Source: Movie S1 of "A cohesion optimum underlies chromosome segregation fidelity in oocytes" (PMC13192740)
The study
The authors compare chromosome segregation in oocytes from juvenile (about 3 weeks), young adult (about 3 months) and reproductively aged mice, and test how cohesion, the linkage holding chromosomes together, affects it.

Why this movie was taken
It is part of the basic live-imaging comparison of young adult and juvenile oocytes at the first meiotic division. It shows one oocyte, most likely from a young adult female, with no treatment to alter cohesion described. Chromosomes are labelled with H2B-mCherry (magenta), over a greyscale image of the cell that looks like transmitted light. Single panel, 13 frames; the printed clock (hh:mm) runs from -00:30 to 00:30, about 5 min per frame if evenly spaced, with 00:00 set at anaphase I onset. Scale bar 20 µm.

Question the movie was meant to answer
How do the chromosomes behave before, during and after anaphase I in this oocyte?

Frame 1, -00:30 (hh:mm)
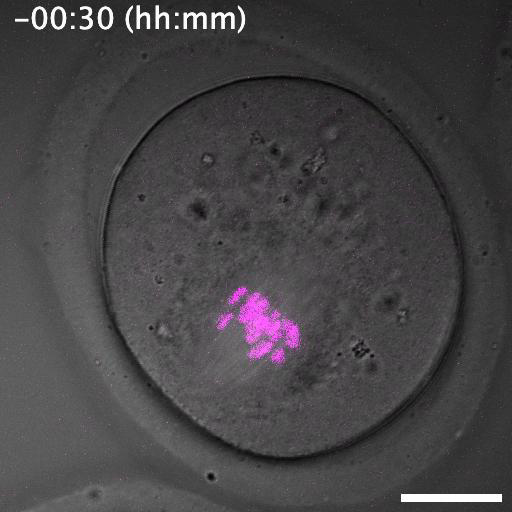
This is a mouse oocyte in meiosis I, a cell about 73 µm across inside its zona pellucida, with no polar body yet. From other work, its 20 bivalents are homologous pairs linked by crossovers and held by Rec8 cohesin along the chromosome arms. An acentrosomal spindle pulls the homologues toward opposite poles, and cohesin resists, creating the tension that stabilises correct kinetochore attachments. Once the checkpoint is satisfied, APC/C frees separase to cleave arm cohesin. Homologues then part, while shugoshin-PP2A protects centromeric cohesin so that sister chromatids stay together until meiosis II. Because this cohesin is loaded before birth and shows no detectable turnover in arrested oocytes (PMC4791431), age matters; here H2B-mCherry will show how cleanly the homologues separate.

Thirty minutes before anaphase, the bivalents are gathered in a loose band lying almost square across the spindle, whose faint fibres run through a granule-poor zone toward the nearest cortex. Most chromosomes merge into one mass, but two elongated bodies stand apart at one end of the band: one is level with the plate, the other about 4–5 µm nearer the cortex-facing pole. Alignment there may be incomplete, or the pair may be one stretched bivalent. The spindle is already off-centre, consistent with the actin-driven migration known in mouse oocytes, which makes the coming division asymmetric and yields a small polar body.

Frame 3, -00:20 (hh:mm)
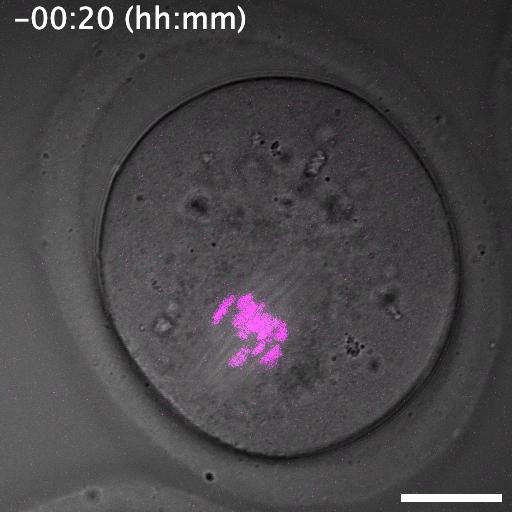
The oocyte is still in metaphase I, its spindle keeping bivalents under pull while arm cohesin holds, since the H2B-labelled chromosomes stay in one group and show no two-way split. Individual chromosomes keep adjusting: the two bodies at the band's edge come end to end and by -00:20 form one rod parallel to the spindle fibres. They are probably homologues of one stretched bivalent or two overlapping ones, so my earlier reading of incomplete alignment is less secure for them. At the opposite edge, a body loosely attached to the mass extends about 2–3 µm toward the cortex-facing pole and now looks separate. Oscillation, uneven pull, or an arm leaving focus could each explain this; early cohesin loss cannot be inferred.

Spindle fibres are visible on both sides of the chromosomes, along the axis of the coming separation. The group moves only about 1 µm nearer the cortex relative to the cell, suggesting slow migration at most.

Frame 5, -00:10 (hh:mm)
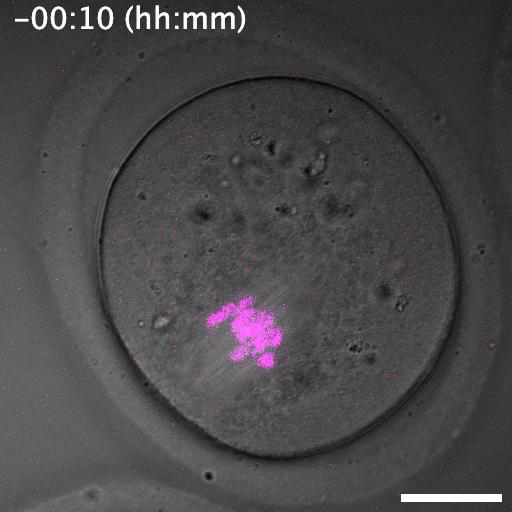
The oocyte still holds its homologues together ten minutes before anaphase I, with bivalents shifting under spindle pull but no two-way split of the H2B signal. The group becomes somewhat more compact: the body that looked separate on the cortex-facing side now touches the mass again, mainly because the mass has closed the gap. That favours reversible metaphase movement or overlap in depth over early cohesin loss. The rod at the edge pivots and its inner end meets the mass, while its outer end stays about 1–2 µm nearer the cortex-facing pole. It could be a bivalent under uneven pull or simply one tilted in depth, so alignment remains unsettled there.

The whole group drifts roughly another 1 µm toward the cortex, in keeping with slow migration. From other work, APC/C has been destroying securin and cyclin B1 for some time by this stage, so separase is probably close to release, though nothing here reports it.

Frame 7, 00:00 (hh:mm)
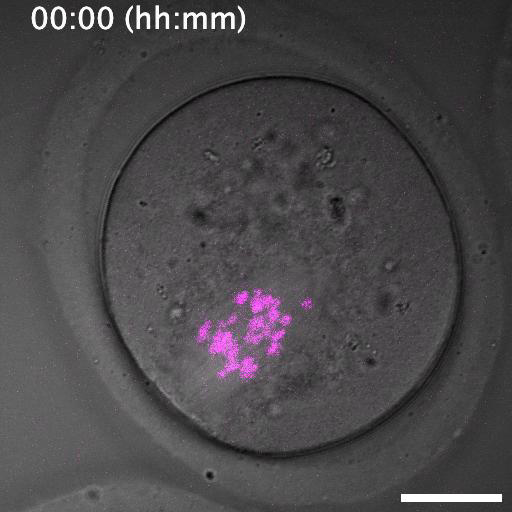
The oocyte has entered anaphase I. At -00:05 its chromosomes still formed one connected mass, but by 00:00 they lie in two facing groups about 9–10 µm apart along the spindle axis, with one faint body still trailing the outer group. So abrupt a split implies that separase has cleaved enough arm cohesin to free the homologues, though nothing here reports cohesin. At the band's edge, bodies now lie in both groups where the rod had been, supporting its identity as one stretched bivalent, though I cannot trace them with certainty.

One small body behaves differently. It appeared just off the mass on the inward-facing side at -00:05, and one in line with it now lies about 4 µm ahead of the inner group, toward the inner pole. If it is the same body, it was displaced before the main split: perhaps an early-parting homologue, a prematurely separated chromatid or a misaligned chromosome. It carries about 2% of the H2B signal, near the 2.5% average for one of 40 homologues, so a whole homologue fits well; overlap within the groups makes this too rough to exclude a chromatid. No cleavage furrow or polar body is visible yet.

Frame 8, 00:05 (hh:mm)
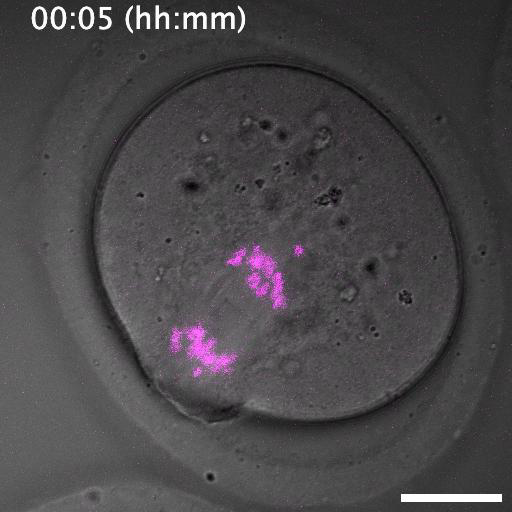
The oocyte is in mid-anaphase I and has begun forming its polar body. Its two chromosome groups move from about 9.5 µm to roughly 19 µm apart, around 2 µm/min, with fibres spanning a longer midzone. That distance suggests spindle elongation adds to poleward pulling, although only separation is measured. No chromatin is left between the groups, so nothing lags in this view. The inner group travels farther, partly because surrounding granules shift the same way by 2–6 µm.

The cortex facing the outer group, smooth five minutes ago, now bulges about 18 µm wide between two indentations. In other mouse oocytes, chromatin-derived Ran-GTP builds an actin cap ringed by myosin, and protrusion begins only after anaphase onset, as the spindle is pushed into the cortex (PMC6168559); this is probably the same programme, though no furrow has closed.

The small body still leads the inner group by about 5 µm, so it is probably moving with that spindle half and staying on the egg side. A second body of similar size now stands just ahead of the outer group, on the same side of the spindle axis. The two could be partner homologues that led their sets, which would weaken the case for a lone chromatid, but I cannot trace the second one back.

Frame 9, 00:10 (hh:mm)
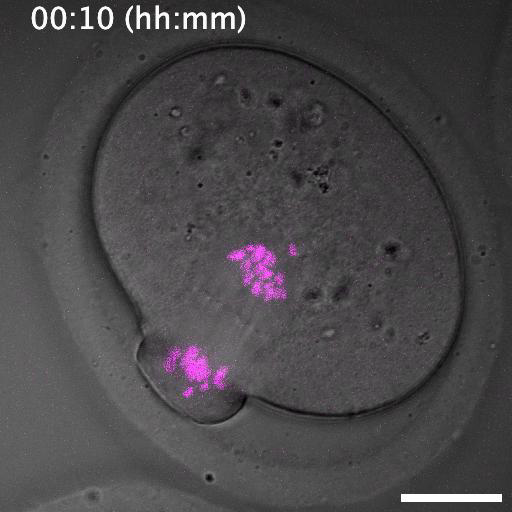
The oocyte is in late anaphase I, with polar-body formation now outpacing chromosome separation. The two chromosome groups are about 23 µm apart, up from about 19, so separation has slowed to under 1 µm/min. The outer group accounts for most of this, moving about 4 µm into the bulge, while the inner group barely shifts.

The bulge has become a rounded dome about 23–24 µm wide at its base, with sharper shoulders. The egg cortex opposite the bulge, along the spindle axis, holds still, while the flank to one side rounds out by 4–5 µm; cytoplasm is probably being displaced sideways as the neck folds in. In other mouse oocytes, Cdk1 inactivation triggers formin-built actin that drives the anaphase spindle into the cortex and raises the protrusion around it (PMC6168559). The outer group's advance fits that, though no actin is labelled. The neck remains wide open, with no chromatin visible across it.

The inner group compacts slightly, while the outer one looks looser. The isolated egg-side body sits about 1 µm closer to its group but remains separate, and its counterpart in the polar body leads its own group's centre by about 5 µm. This symmetry favours a pair of leading homologues over an error confined to one side.

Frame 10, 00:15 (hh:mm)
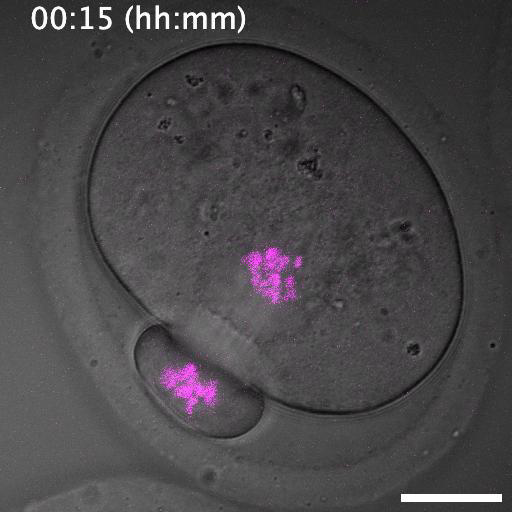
The oocyte has moved into late anaphase–telophase I, and its polar body is now taking shape as a separate compartment. A dark boundary spans the neck, about 24 µm wide, and the rim folds in sharply at both ends. This fits an ingressing contractile ring, but shading from membrane outside the focal plane means closure is not established.

The chromosome groups reach about 27 µm apart, up from 23, with no chromatin left between them, so spindle elongation is probably still contributing. A fine, ragged line about 10 µm long crosses the axis near their midpoint, bordering a pale fibrous zone. It may be the antiparallel microtubule overlap, which in other cells helps build the midbody. The neck lies several micrometres cortexward of it, so the division is asymmetric relative to the spindle too.

The outer group has regathered, suggesting its earlier looseness was transient or viewpoint-related. The egg-side body is now within about 1 µm of its group, partly because the group moved toward it, consistent with its retention in the egg.

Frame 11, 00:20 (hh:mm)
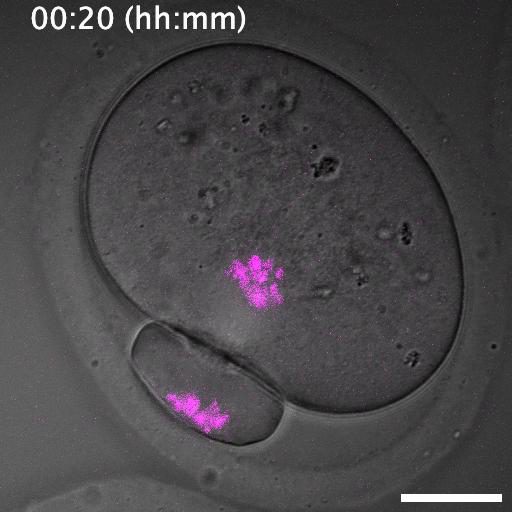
The oocyte is in telophase I: spindle elongation has nearly stopped, and membrane now appears to partition egg from polar body. The chromosome groups are only about 1 µm farther apart, at roughly 28 µm, while both shift cortexward, the inner by about 3 µm and the outer by about 4 µm. So the whole spindle is probably still being moved toward the polar body. In other mouse oocytes, formin-driven actin pushes the anaphase spindle this way after Cdk1 inactivation (PMC6168559); the closing ring gripping the midzone could contribute too.

The shaded neck has resolved into a sharp, continuous boundary about 30 µm long. The ragged midzone line is gone from its former place, and small folds mark the polar-body side of the new boundary. In mouse oocytes, the midzone microtubules become a midbody between egg and polar body (PMC10654508), so a narrow out-of-plane bridge could persist here. The boundary now lies only 2–3 µm from the midpoint between groups, so the spindle asymmetry I noted was largely transient.

The outer chromosomes flatten against the polar body's far cortex. The inner group remains clustered, with the small body, still unidentified, at its edge inside the egg; no chromatin crosses the boundary.

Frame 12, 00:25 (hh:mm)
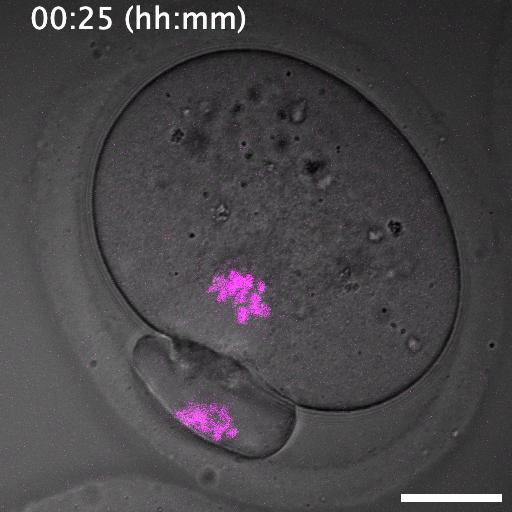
The oocyte is still in telophase I, with its spindle past full extension: the chromosome groups sit about 26 µm apart, down from roughly 28. The egg-side group does most of this, moving about 4 µm toward the polar-body boundary. Midzone compaction and spindle shortening could draw it there, though tilt in depth could account for some of the drop, as the granules show that the focal plane has shifted.

The boundary between egg and polar body now looks irregular. One end folds several micrometres into the polar body, beside a dark, mottled zone. This may be membrane gathered around the closing ring, or egg cytoplasm overlapping the polar body in depth, so the sharp partition at 00:20 did not establish closure.

The egg chromosomes remain condensed and individually distinguishable, as expected of mouse oocytes, which pass to meiosis II without rebuilding a nucleus. The small body travels with them at their edge. Polar-body chromatin looks more diffuse, which defocus could explain without decondensation.

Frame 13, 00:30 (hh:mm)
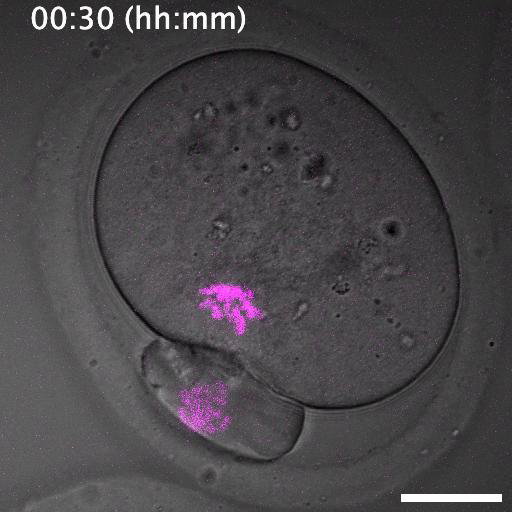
The oocyte is finishing meiosis I, drawing its two chromosome sets back toward the new boundary: their spacing falls from about 26 to 22 µm, each group moving 2–3 µm. This strengthens the case for spindle shortening and midzone compaction, though the polar body also shifts 1–2 µm along the egg surface and may be rolling.

The egg chromosomes form a fan, close-packed on the side away from the boundary with rod-like bodies pointing toward it, probably arms trailing behind pole-facing centromeres. A small knob at the fan's edge lies where the small body would be after moving with its group, so that body has probably joined the egg set, touching it rather than vanishing into it. Polar-body chromatin is rounder and fainter; defocus or decondensation could explain this.

Paired membrane lines run along part of the boundary, supporting partition, but its mottled stretch could hide an open bridge. Homologues separated without a visible laggard after one small body's early displacement; chromosome number and sister cohesion remain unmeasured, and no metaphase II plate has formed.

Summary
In meiosis I, a mouse oocyte's acentrosomal spindle pulls paired homologues apart against arm cohesin, until separase cleaves it. From other work, protected centromeric cohesin then keeps sister chromatids paired for meiosis II.

From -00:30 to -00:05, this oocyte's H2B-mCherry-labelled bivalents stayed in one off-centre group, shifting under spindle pull and drifting slowly cortexward. By 00:00 the homologues had parted into groups 9–10 µm apart, implying separase activity. They separated at about 2 µm/min until 00:05, then more slowly, reaching about 28 µm at 00:20; that distance suggests spindle elongation added to poleward pulling.

The cortex facing the outer group bulged at 00:05, and its neck folded in by 00:15, probably through actin-driven spindle migration and actomyosin contraction. A sharp boundary separated egg from polar body at 00:20, though full closure was never established. By 00:30 the groups had come back to about 22 µm apart, probably as the spindle shortened. Egg chromosomes stayed condensed, ready for meiosis II.

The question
Before anaphase (-00:30, -00:10), the bivalents formed a loose but mobile group, with a probable stretched bivalent at its edge. At 00:00 the homologues parted abruptly, and by 00:05 no chromatin was left between the groups. One small body appeared off the mass at -00:05 and ran ahead of the egg-side group through 00:10; it had rejoined the group's edge by 00:30. Afterwards (00:20, 00:30), one set lay in the polar body and one stayed clustered in the egg. The companion recording shows chromosomes strung between the two sets through 00:30, as its juvenile caption describes. The clean division here therefore matches the caption for a young adult oocyte, and laggards would have been visible. The movie cannot show chromosome number, sister cohesion or segregation accuracy, and one oocyte per age supports no general comparison.

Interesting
First, the small body displaced before the main split could be an early-parting homologue, a prematurely separated chromatid or a misaligned chromosome. By 00:05–00:10 a body of similar size also led the polar-body group, on the same side of the spindle, so partner homologues are my favoured guess. Kinetochore labelling with dense 3D imaging, then a chromosome spread of the same egg, would distinguish these.

Second, the chromosome groups moved back together from about 28 to 22 µm after 00:20. Spindle shortening and midzone compaction could reposition the egg set near the cortex for meiosis II. The approach is clear in projection, but tilt or polar-body rolling may contribute. Tubulin and PRC1 imaging in 3D would test this.

Third, the chromosomes lay about 22 µm from the cortex just before anaphase, which is not a sign of failed migration: spindles perpendicular to the cortex average about 24 µm from midzone to cortex at anaphase onset (PMC6168559). Between 00:05 and 00:30 the midpoint of the two sets then moved about 9 µm cortexward, similar to the 8–9 µm post-anaphase migration reported there. Labelling F-actin and the spindle, with formins inhibited only after anaphase onset, would test whether the same force acts here.

